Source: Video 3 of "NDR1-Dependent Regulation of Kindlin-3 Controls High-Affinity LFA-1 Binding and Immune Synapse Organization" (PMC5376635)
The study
The authors place mouse OT-II T cells, which recognise an ovalbumin peptide, on supported lipid bilayers carrying that peptide on MHC (pMHC) together with ICAM-1, the ligand of the integrin LFA-1. They study how LFA-1 and ICAM-1 bind in the immunological synapse, the contact a T cell forms with an antigen-presenting surface.

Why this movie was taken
It extends the single-molecule assay to cultured, activated OT-II T cell blasts, for comparison with naive cells. No mutation or knockdown is stated. White spots are ICAM-1-GPI in the bilayer labelled with ATTO-647N, imaged by TIRF; the T cell itself is not labelled in this channel. Left: ICAM-1 images. Right: the same images with spot trajectories overlaid; the meaning of the track colours is not stated. Recorded at 33 ms intervals, probably shortened to 66 ms; clock in min:s, to about 3 min 17 s. Each panel is 10.9 µm wide if this is Video 3.

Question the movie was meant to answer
Where under the cell are ICAM-1 spots tracked, for how long, and do they move and in which direction?

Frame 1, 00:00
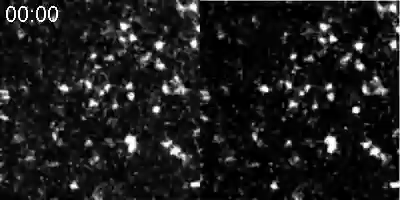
The system is the contact between an activated OT-II T cell blast and a bilayer standing in for an antigen-presenting cell. ICAM-1 is held in the bilayer by a GPI lipid anchor, so an unbound molecule should diffuse quickly, limited only by the lipid. The T cell faces it with LFA-1. In other work, T-cell receptor signalling from pMHC shifts LFA-1 toward its extended, high-affinity shapes, and talin couples its tail to actin that flows from the cell edge toward the synapse centre. An ICAM-1 caught by LFA-1 should therefore slow down, and may be carried inward if that integrin is gripping moving actin. Each labelled ICAM-1 thus acts as a reporter of LFA-1: how long it stays trackable bears on bond lifetime, though dye bleaching also ends tracks, and its path bears on the force-bearing link to actin.

At the start, ICAM-1 is already present as a few dozen scattered compact spots over a dim, grainy background. Their compactness suggests molecules slow enough not to blur within an exposure, but one frame cannot separate bound from free. A few larger, brighter patches probably hold several ICAM-1 molecules close together, or aggregates. No tracks are drawn yet, and the unlabelled cell leaves its edge and centre unmarked, so the inward direction is still unknown.

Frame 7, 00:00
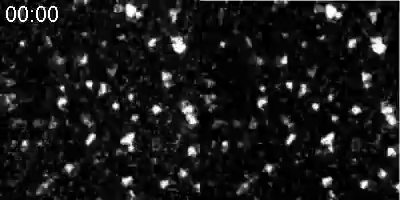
Across the field most labelled ICAM-1 is a mobile, unbound pool, but a central patch already behaves differently, as it would if LFA-1 above it were catching ICAM-1. Outside the middle, only about one spot in ten is found again near its first position after a third of a second. Random diffusion of lipid-anchored molecules at about 1 µm²/s, a typical rate for GPI anchors in fluid bilayers, would carry each one about a micron in that time, enough to scramble the pattern. Actin-driven transport, at most some hundreds of nanometres per second in other T-cell work, would not.

Within the middle 5 µm or so, roughly a third of the spots stay within about 0.15 µm. One is a compact bright spot right of centre; others lie left of and below it, and the large lower patch sits over two such places about half a micron apart. Binding to LFA-1 explains this best. Bilayer defects are a weaker explanation, because in the study's cell-free bilayer ICAM-1 spots are found again no more often than chance. No tracks are drawn yet, and no inward drift can be judged.

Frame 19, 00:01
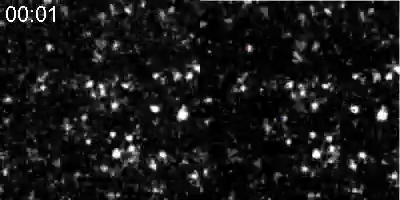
LFA-1 is now probably holding about a dozen ICAM-1 molecules, which stand out from the fast pool by staying put. They cluster in the middle of the field, left, right, above and below centre, and most hold position to within about 0.1 µm for the whole second, when free diffusion at 1 µm²/s would carry them about 2 µm. Two more ICAM-1 spots appear after about 0.7 s and then stay, one just below centre and one toward the upper left, as new captures would. Near the lower edge another holds for about a second and is then lost, through unbinding or bleaching.

Outside the middle, ICAM-1 keeps reshuffling completely, and the bright upper patches have vanished, so those were passing molecules or mobile clusters.

The tracking overlay is beginning as tiny marks and so far covers only some of the held molecules. The right-of-centre ICAM-1 has shifted about 0.05 µm, too little in one second to separate slow actin-linked transport from a static bond.

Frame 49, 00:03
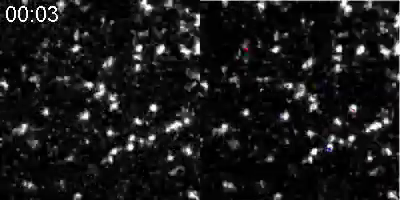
LFA-1 probably still holds around ten ICAM-1 molecules, and one of them may have begun to move. The right-of-centre ICAM-1 persists through repeated turnover of its surroundings, so it is not a slow diffuser passing through, and it has crept about 0.16 µm in three seconds toward the middle of the field. A site near the top of the field stays fixed meanwhile, so stage drift does not explain the creep, but so small a shift could still be a wobbling tether.

The ICAM-1 toward the upper left, caught in the first second, holds until about 3 s and then disappears, leaving a short mark. It unbound or bleached; one disappearance cannot tell which. The ICAM-1 left of centre dims at about 2 s and brightens again in the same place, and signal also recurs at a tracked site below centre. Another ICAM-1 binding clustered LFA-1 could do this, though dye blinking or passing molecules could look the same. The large bright spot near the right edge shifts and is then lost from view, so it was probably mobile ICAM-1, perhaps clustered.

The other tracks remain compact and share no direction, as expected for bonds to nearly immobile LFA-1.

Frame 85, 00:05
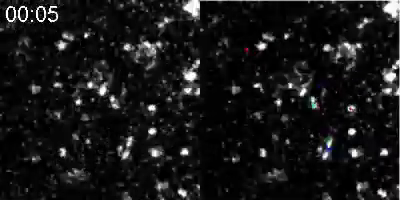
One ICAM-1 is probably being carried slowly by its LFA-1 while the other captures stay where they are. The right-of-centre ICAM-1 is now about 0.25 µm from its starting place, which averages close to 50 nm/s, toward the middle of the field. The central ICAM-1 and the site near the top do not shift with it, so this is not stage drift. In Jurkat T cells actin flows inward at 88 nm/s on average and slows toward the synapse centre (PMC2912367), and in primary T cells bound ICAM-1 slows the flow through talin and vinculin (PMC5778112). An integrin gripping such a flow, or slipping partly against it, would move at this speed. A bilayer defect would not move.

Near the centre, three more ICAM-1 spots lined up under a micron apart hold position throughout these two seconds. The lowest gains a clear track only near 5 s although its signal was there from the start, so a track's appearance need not mark binding. Below centre two ICAM-1 sites half a micron apart both stay occupied. The left-of-centre ICAM-1 flickers but keeps its place. Apart from the one mover, no shared direction is visible.

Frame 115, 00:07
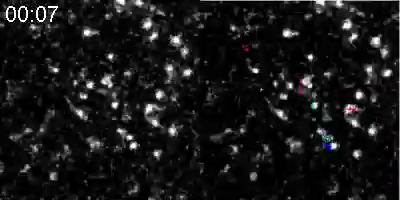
LFA-1 keeps most of its ICAM-1 fixed, while the right-of-centre molecule continues to be carried at about 50 nm/s. That ICAM-1 is now 0.35-0.4 µm from its start, and its lengthening track follows this real displacement. Mobile ICAM-1 passes close beside it, but the shift continues in frames where the spot is isolated, so overlap is not the cause.

The central ICAM-1 stays put, so its bond, if it is one, has lasted more than seven seconds. This contrast within two microns suggests that neighbouring integrins differ in their grip on actin, or that flow differs between them.

Just above the centre, two closely spaced ICAM-1 spots separate. One keeps its place; from about 6.3 s the other moves some 0.3 µm away from the middle of the field, which gives the longer, straighter track segment there. It goes outward at roughly 200 nm/s, faster than the inward mover, so it is probably not following the same transport. An integrin that has lost its anchor and drifts in the membrane, or a short hop between binding sites, could explain it. Below centre, signal keeps recurring around a compact tangle of tracks, consistent with repeated capture by clustered LFA-1, though passing molecules could contribute.

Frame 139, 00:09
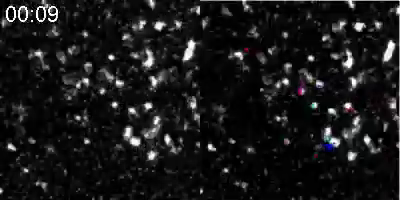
LFA-1 still grips the right-of-centre ICAM-1 and carries it steadily. It advances another 0.1 µm in these two seconds and is now nearly 0.5 µm from where it began, at an almost unchanged 50 nm/s. So even a speed favours continuous transport, as by flowing actin, over a single pull or a wobbling tether. The central ICAM-1 returns to its own site after a brief dimming, and the site near the top is fixed, which rules out stage drift.

Above centre, the ICAM-1 that split from its neighbour goes on moving outward and is now roughly 0.5 µm away, while the neighbour is still visible at its old site. This is therefore displacement of one molecule rather than linking between two fixed ones. It runs against the inward direction, so centripetal flow does not explain it; a loosely anchored integrin, or release and rebinding farther out, could.

The ICAM-1 near the top has kept one place since the start, flickering, and carries no track yet. The tracks therefore undercount immobile ICAM-1, while the surrounding pool continues to diffuse.

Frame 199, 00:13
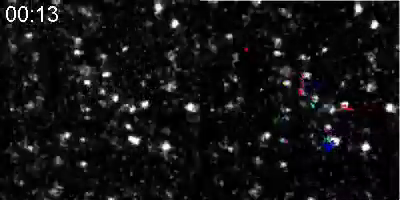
LFA-1 goes on moving its right-of-centre ICAM-1 while other captures stay almost fixed. This ICAM-1 advances another 0.2 µm in small steps toward the middle of the field and is now 0.65 µm from its start, its track trailing behind. Its roughly 50 nm/s has barely changed in 13 s and lies within the actin-flow rates reported in other T cells, so an LFA-1 linked to flowing actin is the likeliest cause. The ICAM-1 near the top does not drift at all, and the bright spot below and its neighbour just above shift no more than about 0.2 µm. Those integrins may be weakly coupled or sit where flow is slow.

Above centre, the outward-moving ICAM-1 stops at about 10 s, 0.7 µm from where it split off, and then stays, as if its integrin had been re-anchored.

The central ICAM-1 is lost after about 11 s, and signal then appears nearly half a micron away. This abrupt change suggests unbinding or bleaching plus a separate capture. The cell's centre remains unmarked, so inward direction is judged only from where held ICAM-1 gathers.

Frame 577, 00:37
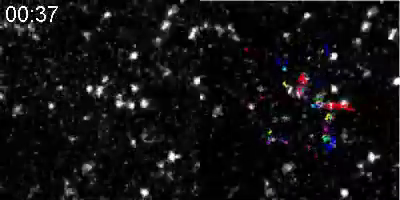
LFA-1 probably keeps carrying its longest-held ICAM-1 with the actin network and then nearly stops. The molecule moves steadily until about 25 s, when it is 1.2 µm from its start at a mean of just under 50 nm/s. From then it hardly advances, apart from one step of about 0.2 µm near 33 s. Neighbouring ICAM-1 comes close, but a separate bright spot can be followed throughout, so its identity is fairly secure. Slower flow farther in, or slipping from actin, would produce the stop.

A second mover appears. At about 34 s an ICAM-1 is caught at the upper right of the group, and by 37 s it has already moved some 0.4 µm. The ICAM-1 that ran outward above centre now drifts back inward by about 0.4 µm in 20 s.

The bright signal below centre has largely gone, and most other captures remain compact, so LFA-1 coupling or local flow is uneven. Held ICAM-1 is most concentrated about 1.5-2 µm from the middle of the group and becomes very rare beyond 2.5-3 µm, whether tracked or not. This reflects where the cell binds ICAM-1, not merely where tracking was done.

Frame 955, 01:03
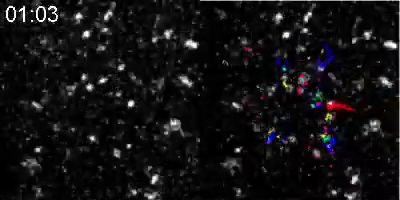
LFA-1 carries a second ICAM-1 inward while the first stays parked. The ICAM-1 caught near 34 s at the upper right of the group keeps moving, changes heading at about 39 s and slows after about 48 s. It disappears at about 52 s, by unbinding or bleaching. Its net path is 1.1 µm in 17 s, about 60 nm/s, almost entirely toward the middle of the group. The first mover came in from the right and this one from above, so two independent molecules now support centripetal transport, as flowing actin would give. Stage drift is excluded, because the ICAM-1 near the top keeps its place.

At the head of the long trail, ICAM-1 ends these 26 s only about 0.1 µm from its 37 s position and wanders no more than about 0.2 µm, so it moves below 10 nm/s, against nearly 50 nm/s before. Actin flow slows toward the synapse centre in other T cells (PMC2912367); the integrin may have reached such a zone, slipped from actin or engaged a static anchor. It has been trackable for about a minute without a break.

Most other captures stay compact and some last tens of seconds, while the outer ICAM-1 keeps diffusing.

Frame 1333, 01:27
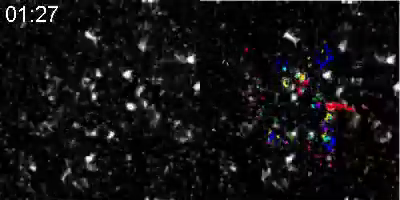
LFA-1 probably still holds ICAM-1 at the head of the long trail, and the stall has become a lasting state. This spot is visible throughout the interval, staying within about 0.15 µm for 24 s with net drift of a few nm/s at most, so slow central flow or static anchoring explains it better than a brief slip from actin. Its brightness has hardly changed, without a gap, for nearly 90 s, which favours one long-held molecule over serial rebinding.

Nearly 2 µm away, below centre, another ICAM-1 is caught at about 70 s and keeps its place within about 0.1 µm to the end of the interval. Other ICAM-1 signals left of centre shift by a few tenths of a micron over tens of seconds, mostly toward the middle, at 10-15 nm/s. New compact marks join the upper central cluster, where ICAM-1 is also held for tens of seconds. Bright outer ICAM-1 keeps redistributing. No further micron-long trail develops here, so most LFA-1 holds its ICAM-1 nearly still or lets it creep, and fast inward transport is the exception.

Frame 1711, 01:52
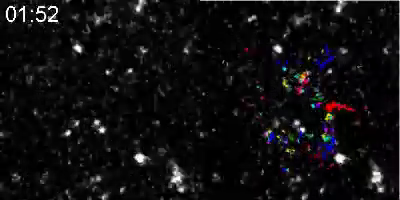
LFA-1's longest hold on ICAM-1 ends in this interval. The molecule at the head of the long trail keeps almost constant brightness until about 1:41 and is then lost within a fraction of a second. So abrupt a loss, with no return, is what unbinding or bleaching of a single molecule would give, and rapid rebinding at an LFA-1 cluster gains no support. A bright spot about 0.5 µm below at 1:44-1:45 is probably a different, short-lived ICAM-1. The ICAM-1 that sat near the top for about 99 s also vanishes abruptly, at 1:39, and the one below centre leaves its site at about 1:41. Three losses so close together may be chance, though a brief loss of adhesion cannot be excluded.

Before it goes, the below-centre ICAM-1 has crept only about 0.15 µm in 30 s, roughly 5 nm/s, toward the middle. From about 1:45 an ICAM-1 sits nearly 0.4 µm from there and then holds still, so this was a hop or a new capture, not continued creep. In the upper central cluster an ICAM-1 takes up a lasting position from about 1:45. New compact tracks fill in around the lower sites, so LFA-1 is still making new, mostly low-mobility captures.

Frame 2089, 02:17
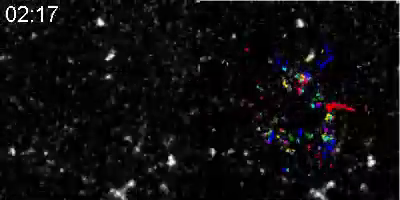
LFA-1 probably keeps one ICAM-1 in the upper central cluster for this whole interval, and that bond creeps inward. The spot can be followed from 1:52 to 2:17, although a brighter, elongated signal passes just below at 2:05. Its net shift is about 0.2 µm toward the middle of the held sites, roughly 10 nm/s, where slow or slipping actin coupling would be enough. Earlier movers from the right and from above also headed inward, so the directions agree on centripetal transport.

Left of centre, an ICAM-1 signal recurs at one place from about 1:56 through 2:17, a second lasting hold that wanders no more than about 0.3 µm. The ICAM-1 below centre moves only about 0.2 µm more and is gone by 2:00, unbound or bleached. Lower right, below the long trail, a fainter ICAM-1 signal wanders back and forth by several tenths of a micron; a loosely anchored integrin would move like this, though several molecules in turn could look the same. The head of the long trail gains no lasting spot. Only a few compact tracks are added, while bright outer ICAM-1 keeps redistributing.

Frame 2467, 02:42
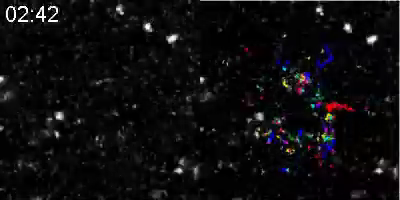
LFA-1 keeps two ICAM-1 molecules through this interval, and both creep toward the middle of the held sites. The one in the upper central cluster moves about 0.25 µm from 2:17 to 2:42, some 10 nm/s, most of it after about 2:28, and is still present at 2:42 though dimmer in some frames. The one left of centre, already there at the start of the interval, moves about 0.3 µm inward, mainly after about 2:31. They approach from above and from the left, so a shared drift of the sample cannot explain both. Slow actin flow gripping their integrins, or slipping past them, would; a gradual contraction of the contact could look the same.

Lower right, an ICAM-1 signal behaves differently. Between about 2:31 and 2:37 it slides over half a micron outward, near 100 nm/s, and by 2:43 signal lies back farther in. This fits LFA-1 with a weak hold on actin, unless different molecules are involved.

The head of the long trail stays empty. Bright mobile ICAM-1 crosses the contact less often than the bilayer outside, which fits partial hindrance or capture beneath the cell rather than exclusion.

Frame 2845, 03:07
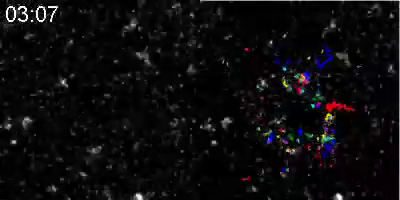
LFA-1 loses its last long-held ICAM-1 in this interval. The one in the upper central cluster keeps creeping inward, another 0.2 µm, fades from about 2:50 and is gone by about 2:55, roughly 70 s after it settled there. The one left of centre keeps its place until about 3:01 and is lost by about 3:04, after some 65 s. Each loss is unbinding or bleaching. By 3:06 hardly any ICAM-1 in the contact stays still, while the free pool keeps diffusing.

The only clear new track lies about 2 µm outside the lower left of the main group. ICAM-1 is held there for about four seconds, from 2:47 to 2:51, with a shift of a few tenths of a micron, and then disappears. This could be a brief LFA-1 bond near the cell edge or a slow diffuser. Lower right, a faint ICAM-1 signal still wanders without settling.

Bright mobile ICAM-1 does enter the contact, but at lower density than outside. Fewer lasting captures could reflect weaker adhesion, but labelled ICAM-1 is also sparser everywhere, so bleaching and chance contribute.

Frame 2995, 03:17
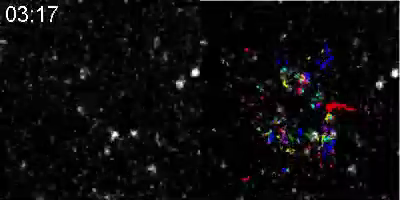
LFA-1 probably still catches ICAM-1 at the end, but only briefly. Left of and below the middle, an ICAM-1 spot stays within about 0.1 µm from 3:11 to about 3:13 while mobile bright patches come and go beside it, and is then lost, by unbinding or bleaching. In the cluster below the long trail, ICAM-1 signal recurs within about 0.2 µm from 3:12 to 3:16 and its site is empty at 3:17, while a neighbour holds from about 3:16 to the end. These are likely short captures, though passing molecules can mimic such recurrence, and no clear new track is added. The patches also show that the contact does not exclude free ICAM-1, although it contains less of it than the bilayer outside.

Overall, held ICAM-1 stays nearly fixed for seconds to tens of seconds, and the longest hold lasts about 100 s. Two molecules move about 1 µm inward at 50-60 nm/s, one of which then parks for over a minute, and others creep inward at 5-15 nm/s. This is consistent with LFA-1 coupling unevenly to actin flow. Actin and the cell centre are unlabelled, so that link remains inferred.

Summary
The blast's LFA-1 probably holds many ICAM-1 molecules in a small central contact, while ICAM-1 elsewhere diffuses freely on its lipid anchor. In the first ten seconds about four spots in ten within the contact are found again within 0.15 µm a third of a second later, against about 6% outside; in the study's cell-free bilayer the figure is no better than chance. About a dozen molecules stand still within the first second. The longest-held ICAM-1 moves from the start, steadily at just under 50 nm/s, reaching 1.2 µm inward by 25 s. It then nearly stops, parks until 1:41 and is lost abruptly. A second ICAM-1 moves 1.1 µm inward between 34 and 51 s, about 60 nm/s, and several others creep inward at 5-15 nm/s. In other T cells, LFA-1 linked through talin and vinculin to centripetal actin flow (PMC5778112), which slows toward the centre (PMC2912367), would produce such transport and stalling. Held ICAM-1 becomes scarce after about 2:00 and the last lasting holds end by about 3:04; free spots also decline, so bleaching contributes.

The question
Where: held ICAM-1 lies in a central region some 5 µm across, densest 1.5-2 µm from its middle and very rare beyond 2.5-3 µm, including among untracked spots. This supports a real contact rather than a chosen tracking area. One site about 4.5 µm from the middle held for 99 s without moving and is unexplained. How long: of signals confined for at least 2.5 s, the median lasts about 6 s, a third exceed 10 s, and the longest about 100 s. These are not bond lifetimes, because bleaching, linking errors and rebinding are unresolved. Movement: most stay within a few tenths of a micron; of those lasting over 8 s, about 70% end nearer the middle, with a median inward speed near 5 nm/s. Two are clearly transported, and one moves outward briefly (6-10 s). The direction is toward the middle of the held sites, not a marked cell centre. In the single naive-cell movie, measured the same way, the median duration and slow inward drift are similar; one cell each cannot establish a difference.

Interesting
1. Held ICAM-1 forms a rough ring 3-4 µm across with a sparse middle, and the first transported ICAM-1 parks on it. The naive-cell movie also shows a ring of tracks. This could be the LFA-1-rich ring of a mature synapse. Confidence is moderate for the ring, low to moderate for its identity. Imaging LFA-1, actin and the T-cell receptor with ICAM-1 would test it.

2. Captures recur in small patches, notably above and below centre, suggesting LFA-1 nanoclusters that favour rebinding. Confidence is moderate that sites recur, low on the cause. Defects are unlikely for most sites, since fixed spots are near-absent outside the contact and in the cell-free movie, but blinking and passing molecules also fit. Super-resolved LFA-1 and LFA-1 blockade would separate these.

3. One ICAM-1 travels while others nearby stay fixed, then stalls for over a minute; another runs outward before drifting back, and a late signal wanders. Integrins may couple to actin unevenly and change state during one hold. Confidence is high for the inward motion, moderate for the wandering, low for the mechanism. Dual-colour actin and ICAM-1 tracking, actin or myosin inhibition and talin depletion would test it, with tension probes to measure force.

